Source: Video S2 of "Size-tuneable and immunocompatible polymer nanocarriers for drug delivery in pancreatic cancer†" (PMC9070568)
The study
The authors make Pluronic F127-polydopamine nanoparticles of about 40, 60 and 100 nm and test them in culture on four human pancreatic cancer cell lines (AsPC-1, BxPC-3, MIA PaCa-2, PANC-1), as possible carriers for the drug SN38.

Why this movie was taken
Videos S1 and S2 belong to the live-imaging toxicity test of empty nanoparticles (0.01–100 µg/mL, beside untreated controls). Which line, dose and particle size is shown, or whether this is an untreated control, is not stated; if the file order is misleading, it could be an SN38 experiment (Videos S7, S8). Single brightfield panel, no fluorescent marker, IncuCyte S3, 10× objective, cells in a 96-well plate at 37 °C. One image every 3 h; printed clock 0 to 3 days. Field 1.75 × 1.29 mm, scale bar 400 µm.

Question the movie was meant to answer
How do the number, area coverage and shape of the cells behave over 72 h under the condition filmed?

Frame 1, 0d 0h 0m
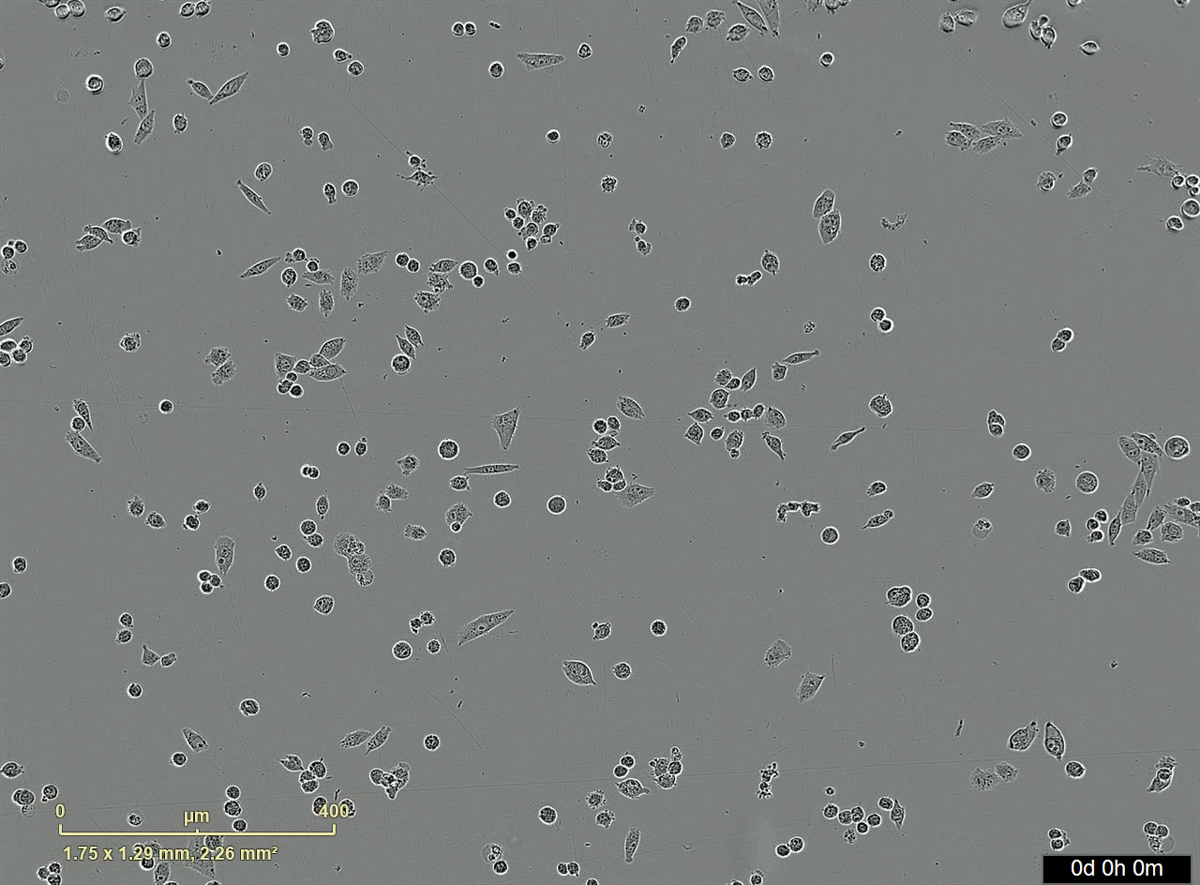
These are human pancreatic cancer cells, an adherent line living on plastic. Such cells grip the surface through integrins, spread by pushing out actin-rich edges, crawl, and round up briefly to divide. With enough nutrients and space, their offspring gradually cover the surface. The experiment asks whether that cycle survives the condition filmed, probably exposure to empty Pluronic-polydopamine nanoparticles or its untreated control. Particles this small would not be resolved individually, so any effect must be read from attachment, division, shape and death.

The population is now sparse and only partly spread. Most cells are still compact and round, about 15–30 µm across with strongly refracting edges, which means they stand tall and have little contact with the plastic. Others have ragged margins, as expected of cells beginning to spread, and a minority are flat, polarised spindles or wedges up to roughly 90 µm long. This mixture suggests cells settling after seeding, though a single frame cannot separate unspread cells from mitotic or dying ones. A few cells are already lost: pale, swollen envelopes and a couple of fragmented clusters show that some death preceded the first image. Small groups may be incompletely separated cells or neighbours already adhering. The round and spindle forms together recall MIA PaCa-2, but that is a guess. Ample open surface leaves room for growth, so crowding should not limit division yet.

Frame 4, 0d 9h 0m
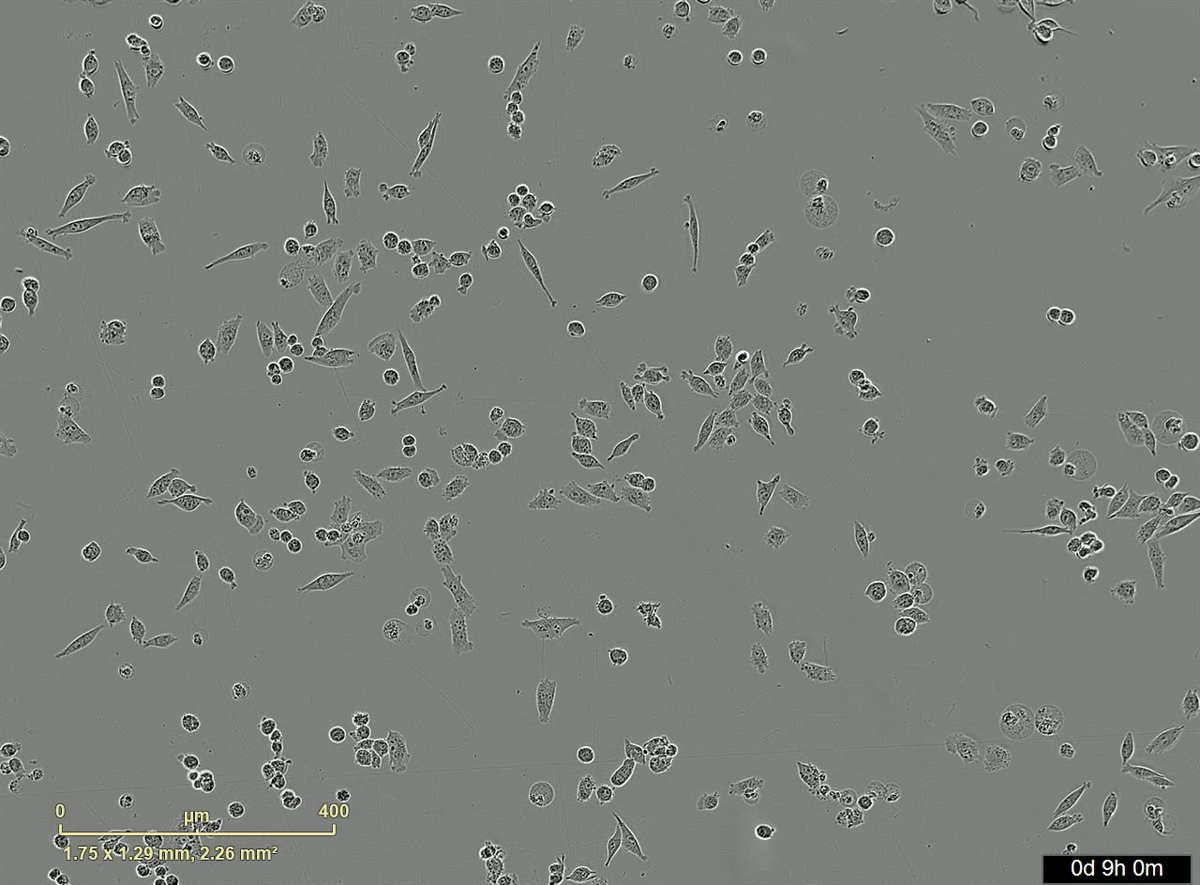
The surviving cells are gripping the plastic and becoming motile, so the spreading phase is well under way. More of them are now flat spindles or wedges, some over 100 µm long, and many have moved between images. In the central group, several round cells have flattened into a loose island of wedge-shaped neighbours. This supports reading some of the round cells at the start as not yet spread. Probably integrin adhesions now anchor actin protrusions and let the cells pull themselves along, though many remain round.

Other round cells were close to death. Between 0 and 3 h about 25 cells scattered over the field, roughly a tenth of the population, ballooned into pale spheres around granular remnants, and many of these have stayed in place since. Most had been compact and round, some of them smooth and isolated, but two neighbouring pairs of larger oval or flattened cells swelled too, to nearly 50 µm. This suggests failed membrane and volume control, as in necrosis or late apoptosis. A burst this early and this widespread fits stress around seeding, handling or dosing, and nanoparticles could also contribute; the movie does not separate them. Divisions cannot be counted reliably: mitotic rounding often lasts about an hour, less than the 3 h sampling.

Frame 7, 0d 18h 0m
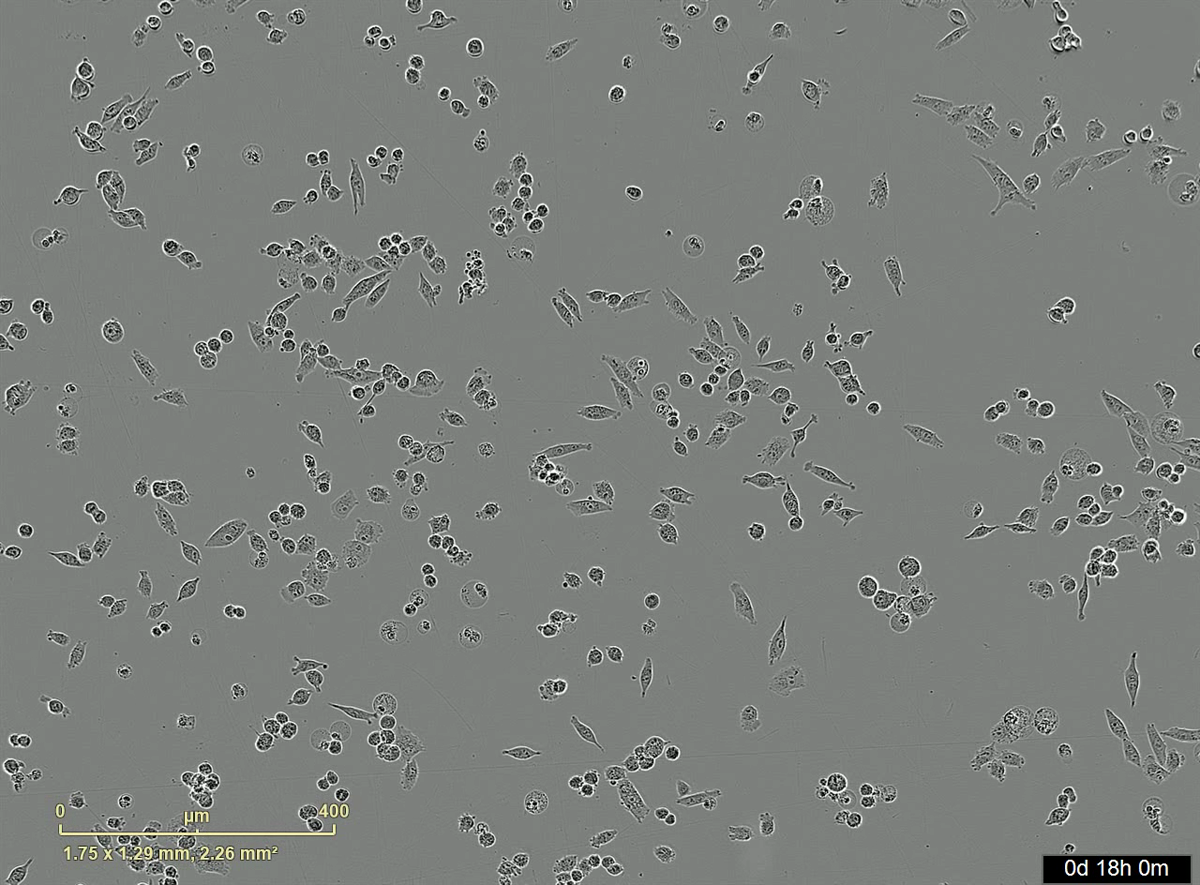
The population is now dividing as well as moving, while a minority keeps dying. Left of the central island, a round cell and a flatter neighbour become two large round cells by 12 h, three by 15 h and four smaller ones by 18 h, best explained by each cell dividing once. Pairs and small clusters of round cells have also multiplied elsewhere, and the number of cells appears modestly higher.

Spreading has not been one-way: the wedge-shaped central island has loosened and now contains many small round cells, and fewer long spindles remain. A few cells at its upper and left edges have swollen into pale ghosts. Mitotic rounding, newborn daughters and weak adhesion could all contribute to the rounding, so roundness alone does not indicate toxicity.

Several clusters bleb into bubbling, irregular surfaces, probably where actomyosin pressure lifts membrane from the cortex. Some bubbling sites at 15 h hold smooth-edged cells at 18 h, so blebbing is not always fatal; another cluster looks fragmented, as in apoptosis. New pale, swollen cells add to the persistent ones. Without a control, these deaths cannot be attributed to particles.

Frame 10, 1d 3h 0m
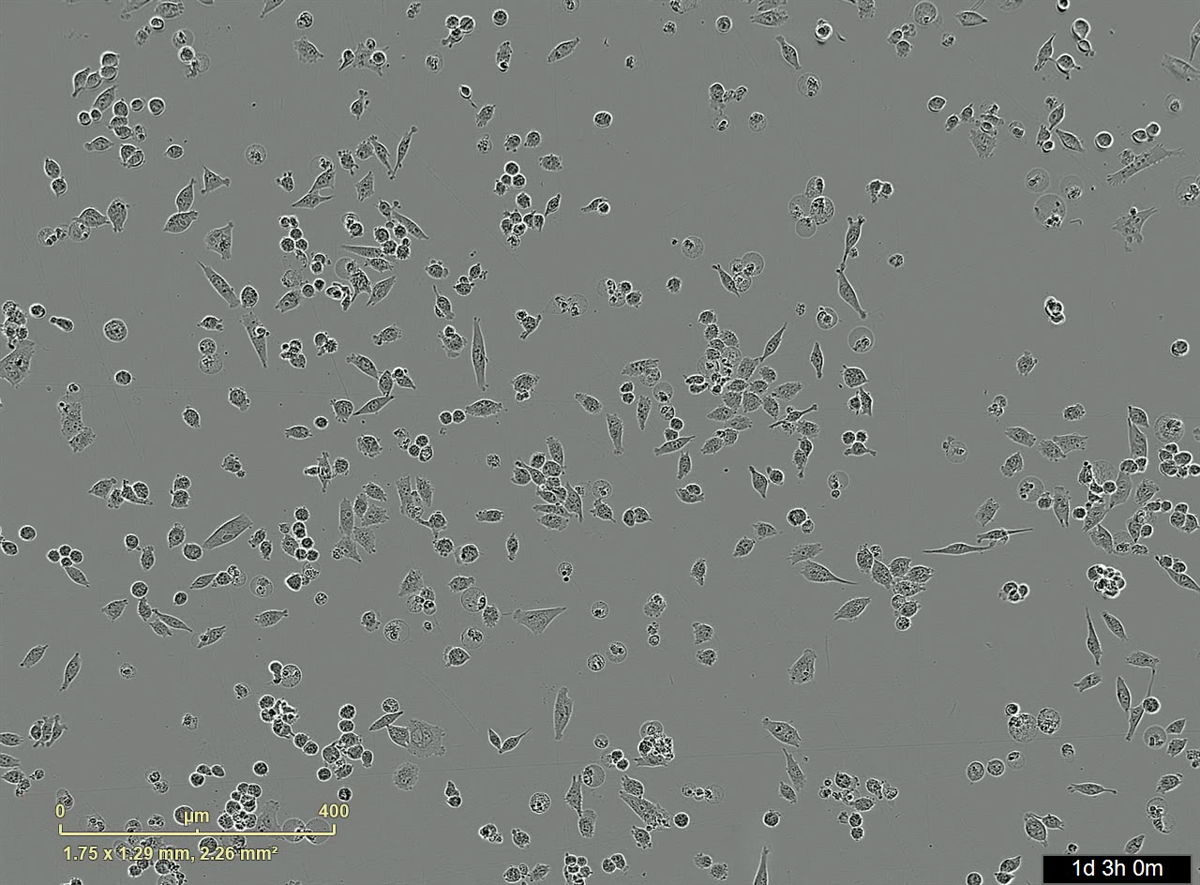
The population keeps growing slowly, with daughter cells now re-spreading beside their sisters, while a steady minority dies. To the right of centre, a group of unusually large round cells gives way to smaller, more numerous cells by 24 h, now a compact, mostly flattened colony. Division followed by re-adhesion fits best. The loosened central island has also filled in with wedge-shaped cells.

Left of that island, a bubbling cluster beside a spindle has become mostly smooth-edged, flattened cells. This strengthens the case that blebbing is often survivable; in many cell types daughters bleb briefly as the cortex relaxes and adhesions re-form. Two other clusters still look bubbling, their fate open.

Death by swelling is quick, its remains long-lived. Below the centre, four compact cells that were neighbours without all touching ballooned together between 21 and 24 h, including two side-by-side cells that were perhaps sisters. The coincidence hints at a shared local stress, though chance clustering is possible. Several older ghosts have barely moved in 9 h. Ghosts therefore accumulate and overstate the current death rate. Much surface remains free, so crowding is not yet the brake.

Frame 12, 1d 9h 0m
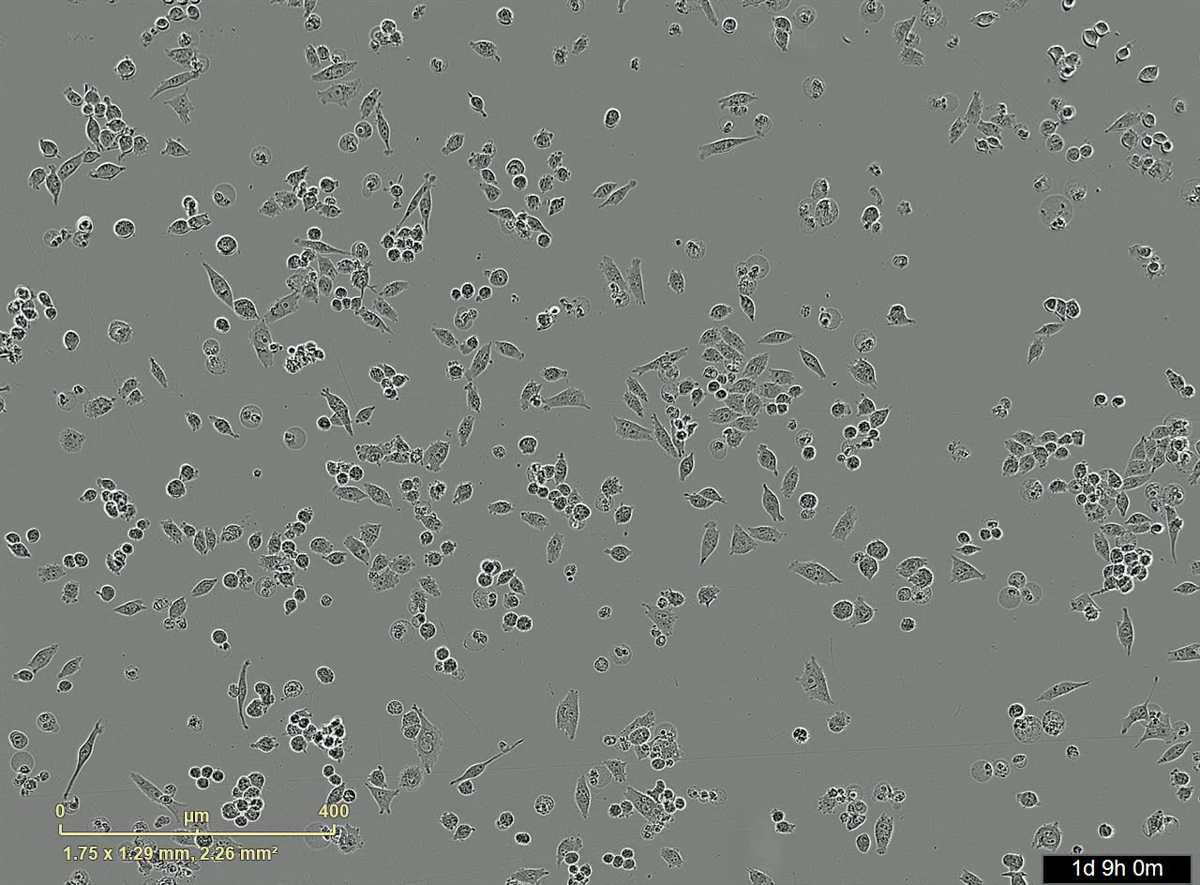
The population is still renewing itself, but division, detachment and death now run side by side. In the left half, a chain of mostly spindle and wedge-shaped cells rounds up into about four round cells by 1d 6h and is a tight round cluster at 1d 9h, which fits mitotic rounding followed by slow re-spreading. The central island remains flattened and well populated.

Adhesion between neighbours is weak: the compact colony to its right, which looked like a stable re-spread group, has broken up, leaving scattered wedges and a few large round cells, perhaps preparing to divide.

Swelling deaths continue. Several new ghosts appear in the left third between 1d 6h and 1d 9h, at or near sites that held round or elongated cells, and a small cluster of round cells toward the right edge has also gone pale and swollen. Death thus probably does not require prolonged rounding. A cluster left of centre bubbles more strongly, its fate unclear. Net growth looks modest, with much surface still free.

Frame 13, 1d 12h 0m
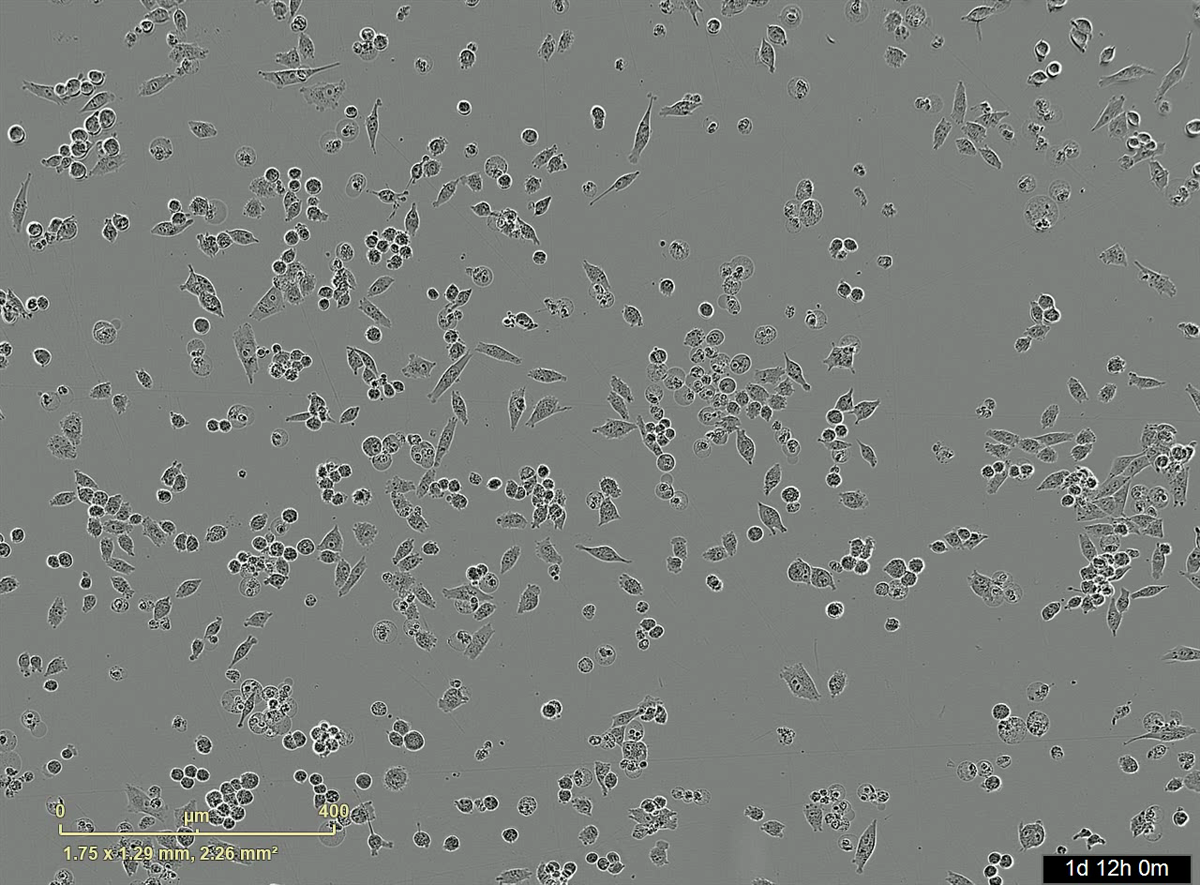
Individual cells are switching between rounding, dividing and spreading, while swelling death strikes whole groups. Near the left edge, two isolated large round cells are replaced by a close pair and a group of about three smaller cells, best explained by division. Below them, tight clusters of round cells have opened into a chain of wedge-shaped cells, so their earlier rounding was reversible and adhesions have probably re-formed.

The strongly bubbling cluster left of centre has resolved into distinct, mostly smooth round cells, again showing that blebbing need not end in death. Nearby, ragged flattened cells have become large smooth spheres; some may be entering mitosis, but the paler ones may be swelling.

At lower left, smooth round cells around a spindle have ballooned together into a patch of about eight pale, overlapping envelopes, while the spindle itself survives among them. The central island, which already held a few ghosts, has lost more of its upper part to pale, granular round cells, though others remain wedge-shaped. A local neighbourhood effect is possible in both places, but the surviving spindle and wedges argue against simple spread from cell to cell, and the cause cannot be assigned without a control. The covered area still creeps up, to about 28% of the field, though ghosts count toward it.

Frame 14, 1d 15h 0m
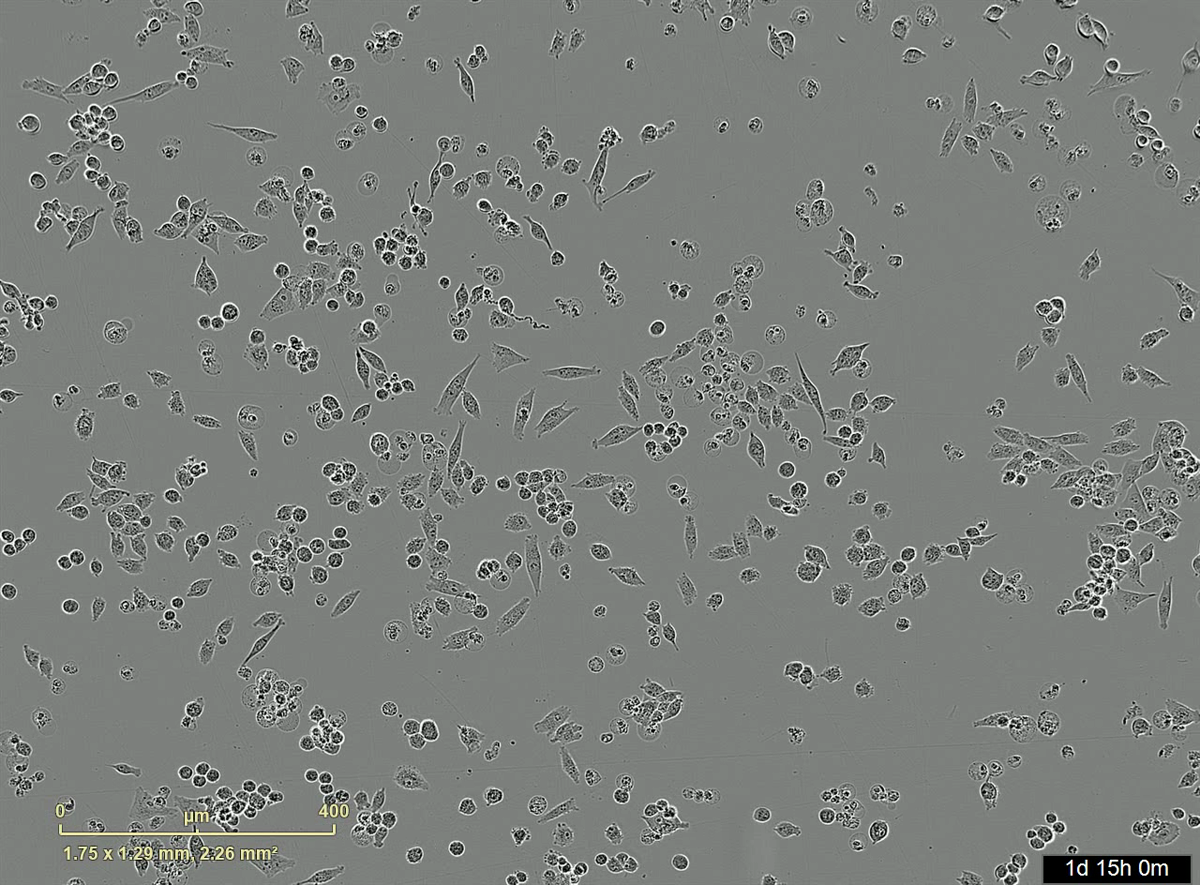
The living cells are still cycling between division and re-spreading while swelling deaths continue, so turnover persists without a clear shift in balance. Left of the bubbling cluster, a single large round cell is replaced by a small touching pair, best explained by division. At the left edge, three round cells, two of them half outside the field, are now a group of four; one division fits, but cells moving in could also explain it. Above the new pair, mostly round and short cells have flattened into a connected group of about seven wedges, so their adhesions have probably re-formed. A round pair beside an old ghost is also gone, with spindles now close by, perhaps sisters that spread and parted.

The large smooth spheres left of centre, which I had left open between mitosis and swelling, have mostly ballooned into pale ghosts around granular remnants, favouring death. New swelling also appears near the upper right edge. The central island still contains many pale, granular cells, but wedges persist around them and a bordering spindle now stretches to about 120 µm, so the damage has not visibly swept through the neighbourhood.

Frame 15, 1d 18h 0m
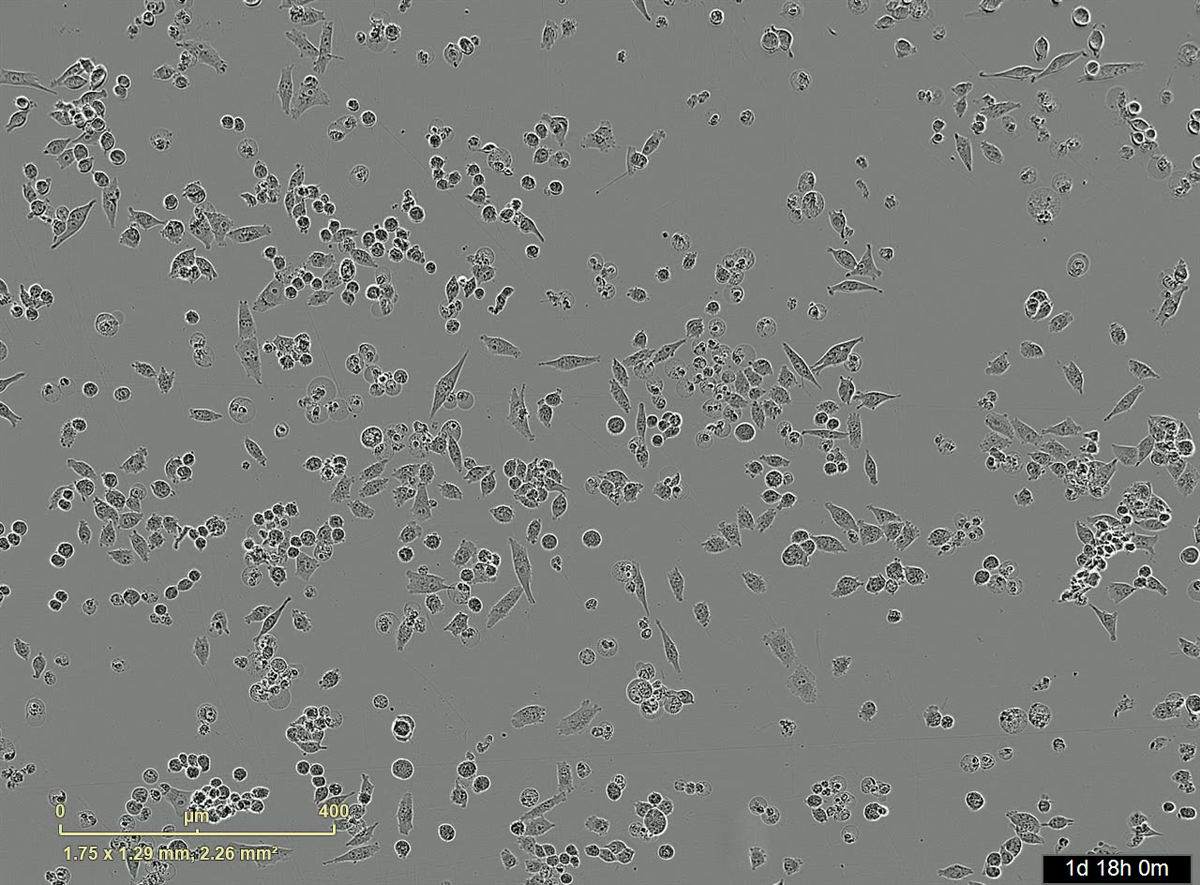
The population is still turning over, with rounding, division, re-spreading and swelling death happening in different neighbourhoods. On the upper edge of the bubbling cluster left of centre, a round pair is replaced by an arc of about four smaller cells, best explained by division. Farther below, a flat, ragged cell gives way to one large smooth sphere, probably a cell entering mitosis, though early swelling remains possible. Beside it, a tight round trio is replaced by one dense body inside a bright rim; stacking, engulfment of one cell by another or the start of death could each explain it.

Adhesions are reforming elsewhere: right of centre, mostly rounded cells have opened into a group of wedges, and wedges have spread beside the pale ghosts left of centre. Above those ghosts, compact round cells have ballooned to about 40–45 µm, so volume control is still failing locally. The long spindle bordering the central island appears to have shortened, so such elongation is transient. The covered area still edges up, to nearly 31% of the field with ghosts included, so loss has not stopped the spread of the culture.

